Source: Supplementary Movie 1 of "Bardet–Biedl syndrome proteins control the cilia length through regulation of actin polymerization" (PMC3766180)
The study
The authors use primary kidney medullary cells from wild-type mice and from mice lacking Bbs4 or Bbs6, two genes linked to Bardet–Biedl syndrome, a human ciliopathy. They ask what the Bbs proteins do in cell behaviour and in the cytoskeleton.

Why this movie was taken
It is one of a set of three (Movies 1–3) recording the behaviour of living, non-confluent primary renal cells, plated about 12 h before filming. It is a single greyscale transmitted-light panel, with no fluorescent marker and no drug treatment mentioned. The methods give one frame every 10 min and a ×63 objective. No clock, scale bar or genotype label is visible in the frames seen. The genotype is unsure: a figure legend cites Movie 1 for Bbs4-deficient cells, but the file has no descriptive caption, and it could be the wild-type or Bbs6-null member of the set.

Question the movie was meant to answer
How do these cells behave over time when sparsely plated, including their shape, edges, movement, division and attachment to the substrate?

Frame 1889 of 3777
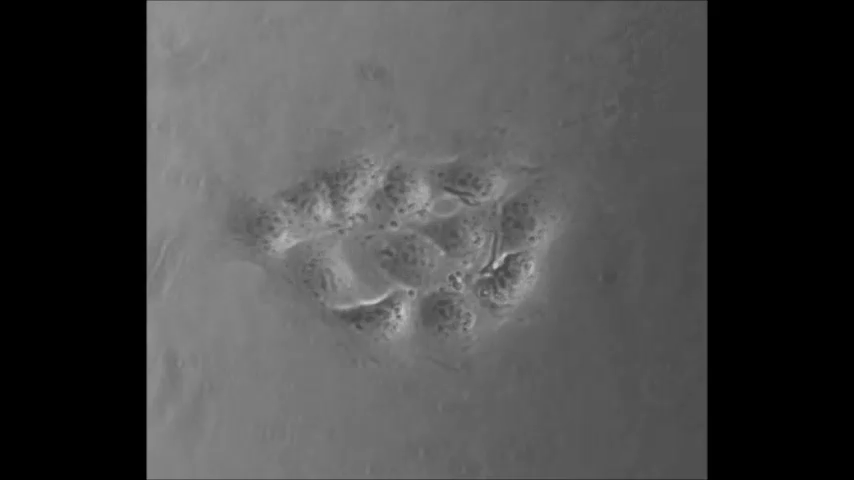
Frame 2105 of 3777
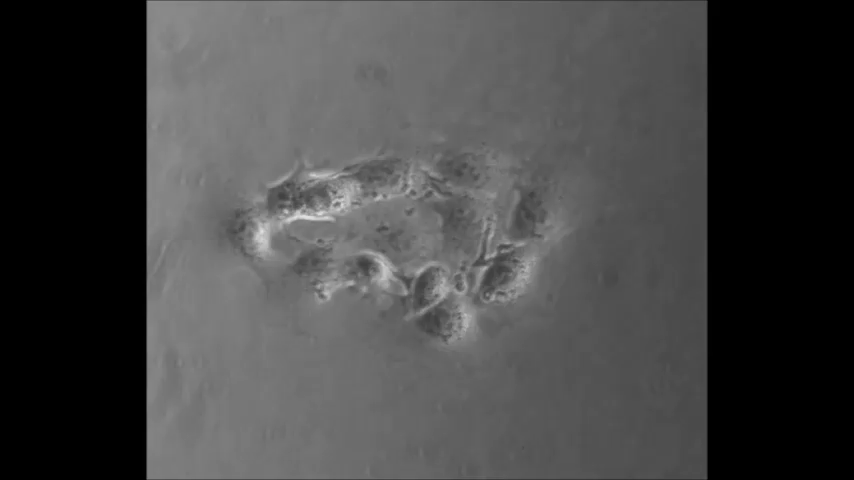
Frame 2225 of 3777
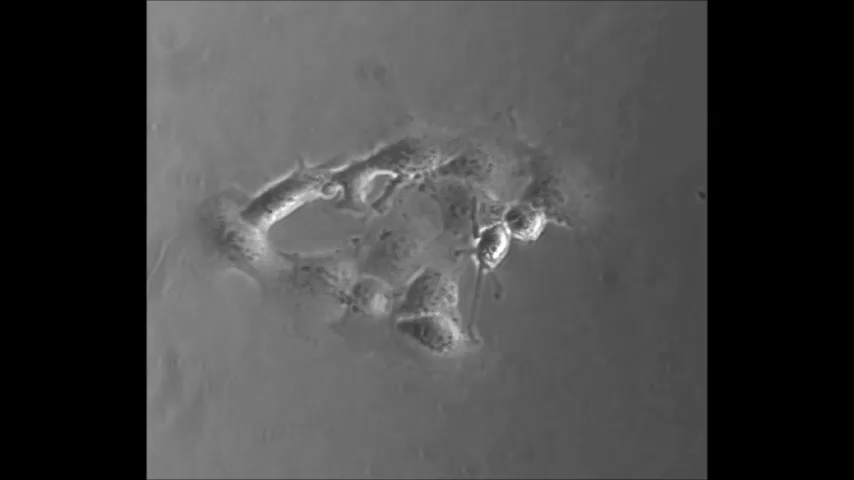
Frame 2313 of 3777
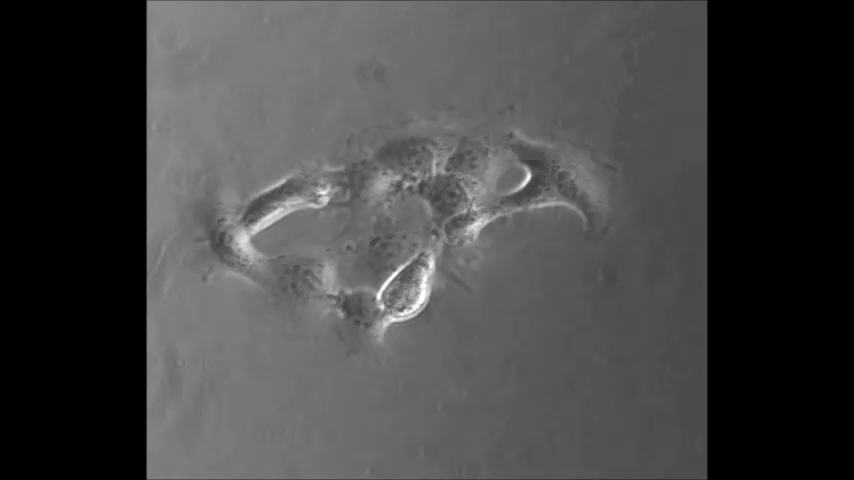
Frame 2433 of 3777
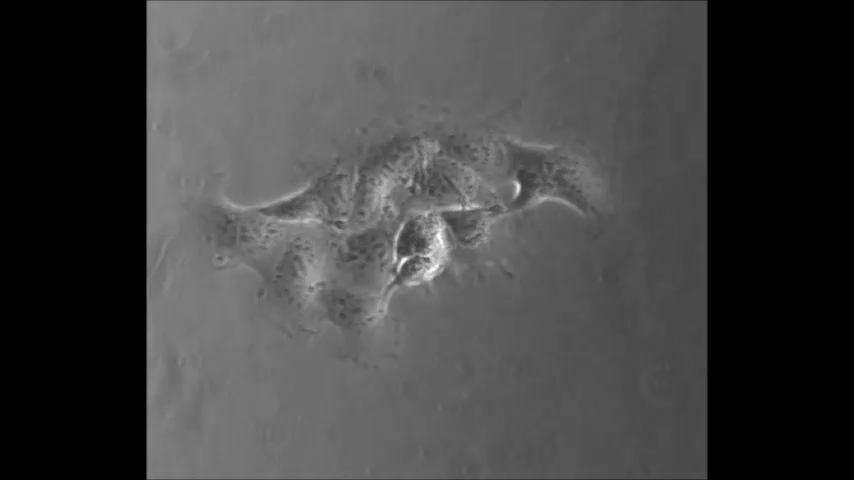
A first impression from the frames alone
Two gaps of similar starting size and shape meet opposite fates: one seals, the other grows into a large hole. Seen: at 1823 a smooth, rimmed oval lies in the upper row. It is smaller at 1889 and absent at 1930. At 3305 an oval of roughly the same apparent size and aspect ratio, in a close-up of the same scale, has become a large round hole by 3425 and is wider at 3513. Established: small epithelial gaps usually close by lamellar crawling or an actomyosin purse-string, and growth or closure is often framed as a size threshold. Inference: size alone cannot set the fate here. Local tension, rim adhesion, thickness of the surrounding cells or the state of the island must decide it. The sealing gap lay among flat, granular cells. The growing one lay in very thin cytoplasm, next to a cell that had just been rounded and near a taut left corner.

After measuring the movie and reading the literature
Similar-sized gaps closed or grew in one island
In one island of Bbs4-deficient mouse kidney cells, three of four tracked gaps closed and one kept growing, although the growing gap was first seen at a size that two of the closing gaps had also reached; what decided the outcome was not measured.

What is untested comes first. No force, adhesion or myosin signal exists in this movie, so why one gap grew and others closed is not known.

What is seen is sound. Among about 126 distinct images, a smooth rimmed oval in the upper row of the island holds near 1,000-1,140 square pixels for three images, then shrinks and is covered by granular cytoplasm at frame 1919. Its interior resembles open substrate. Later a second gap, absent at 3270, is 1,222 square pixels at 3298, about 3,000 one image later, and beyond 7,600 at 3389. Outline ranges of the two overlap at the matched size. The first was then at its plateau and the second new, so they match in size, not stage.

Two other gaps in the same island also closed, giving three of four closed and one grown. The left one is the most informative. It jumped from about 1,500 to 3,800 square pixels in one image with all 16 rim sectors retreating by a median of 11 pixels. The growing gap made the same step, from 1,220 to 3,000, also with 16 of 16 sectors and 11 pixels. Yet the left gap turned round and filled in.

This supports the narrow claim that a size of about 1,000-1,500 square pixels does not settle a gap's fate. It also defeats simple predictors. A bright, taut rim does not mark the growing gap at first sight, and retreat of the whole rim does not mark it either. An advancing flat edge accompanies closure, but this comes close to restating it. A size limit above roughly 3,800 square pixels remains possible: all three gaps at or below it closed, and the one that passed it did not. An untidy fifth enclosure among rounded cells weakly speaks against such a limit. My best inference, at somewhat under even odds, is that bordering cells around the closing gaps resumed spreading and those around the last did not.

No enclosed gap was seen in sampled frames of the two other live movies. With one movie each, nothing can be said about genotype.

The source paper does not discuss these gaps; its Figure 1A shows this island as Bbs4-null but ends earlier. Figure labels and Methods disagree on the time step, so only images are counted. Spontaneous holes that close or persist are already described, most closely in PMC13469578, and gap closure is known to depend on size, junctions and edge mechanics. What remains new is one well-measured example.

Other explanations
1. Low size threshold (a gap near 1,200-3,800 px2 must grow). Against: L reached 3785 (3370-4270) and closed. Under 5%.

2. High size threshold, above about 3,800 px2. NOT excluded: all 3 gaps that stayed at or below 3785 closed, and the only one that passed it did not close. It would explain persistence, but not why G2 went on growing through the size where L turned. About 30%.

3. Tension or weak adhesion (dewetting-like retraction). For: G2's smooth round rim retreats in all sectors, with a taut corner beside it. Against: L showed the same retreat beside a taut strap and closed. Not measurable. About 40% as a contributor.

4. Outward spreading of the island: textured footprint, hole included, about 59,000 px2 at 3242 to 67,500 at 3480, against 47,000-49,000 during G1. Weak, because the hole is part of the footprint. About 25%.

5. A bright rounded cell beside G2's birthplace (3179-3298) triggered opening. One event; about 35% as trigger, no account of growth.

6. G1 is thin cytoplasm or a vacuole: about 10%.

7. Artefact: about 2%; field and fixed marks do not change scale.

8. Loss of Bbs4: cannot tell; one movie each, differing islands.

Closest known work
Nearest: PMC13469578 (opened in passages): simulations of spontaneous holes in cell monolayers that close or persist depending on friction and activity; it states that holes in earlier MDCK experiments were categorised as short- or long-lived. Same: both fates in one kind of sheet, governed by mechanics. Left as new: only an example in one small primary Bbs4-null island, with areas of four gaps.

PMC4309897 (opened in passages): closure of imposed non-adhesive keratinocyte gaps depends on size, curvature and junctions, with a critical diameter near 150 um; adhesive gaps close mainly by crawling. It supports size mattering as well as other factors. Differs: imposed gaps.

PMC5490010 (opened in passages): tunnels through endothelial cells open by dewetting and close by membrane extensions; after ablation 80% of NMII-depleted ones kept growing. Differs: toxin-induced, within one cell.

PMC13478634 (opened in passages): growth of the zebrafish nostril opening; says smooth round holes can arise from contraction and/or low adhesion. Differs: in vivo and programmed.

PMC3555844 (opening of abstract only): conference version of the source.

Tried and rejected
Results that went against my reading:
- 'A gap grows when its rim retreats all round, and closes if one flat side advances': not predictive. L had 16 of 16 sectors retreating at 2164-2192 and then closed.
- Rim brightness at first sight: overlaps between G2 and closing gaps.
- Excluding every size threshold: not possible; one above about 3,800 px2 fits 4 of 4 gaps.
- R as a clean bare gap: interior 6-13 levels above background.
- G1's first outline is about 16% smaller than G2's, and stages differ; match holds only within outline error.

Method problems: automatic tracing of small gaps took in halo and overestimated G1, so hand outlines were used; the first background fit failed and was redone. L was outlined in 7 of its images (2136 and 2255 omitted), so two of its steps span two images. Outlining was not blind. An upper-right enclosure (about 4002, 2842, 2132 px2) among rounded cells was left out because cell movement collapsed it; it is a fifth enclosure, also shrinking, slightly above 3,800 when first outlined but not a clean gap, so it only weakly disfavours the high threshold. Island area did not separate pulling from hole growth.

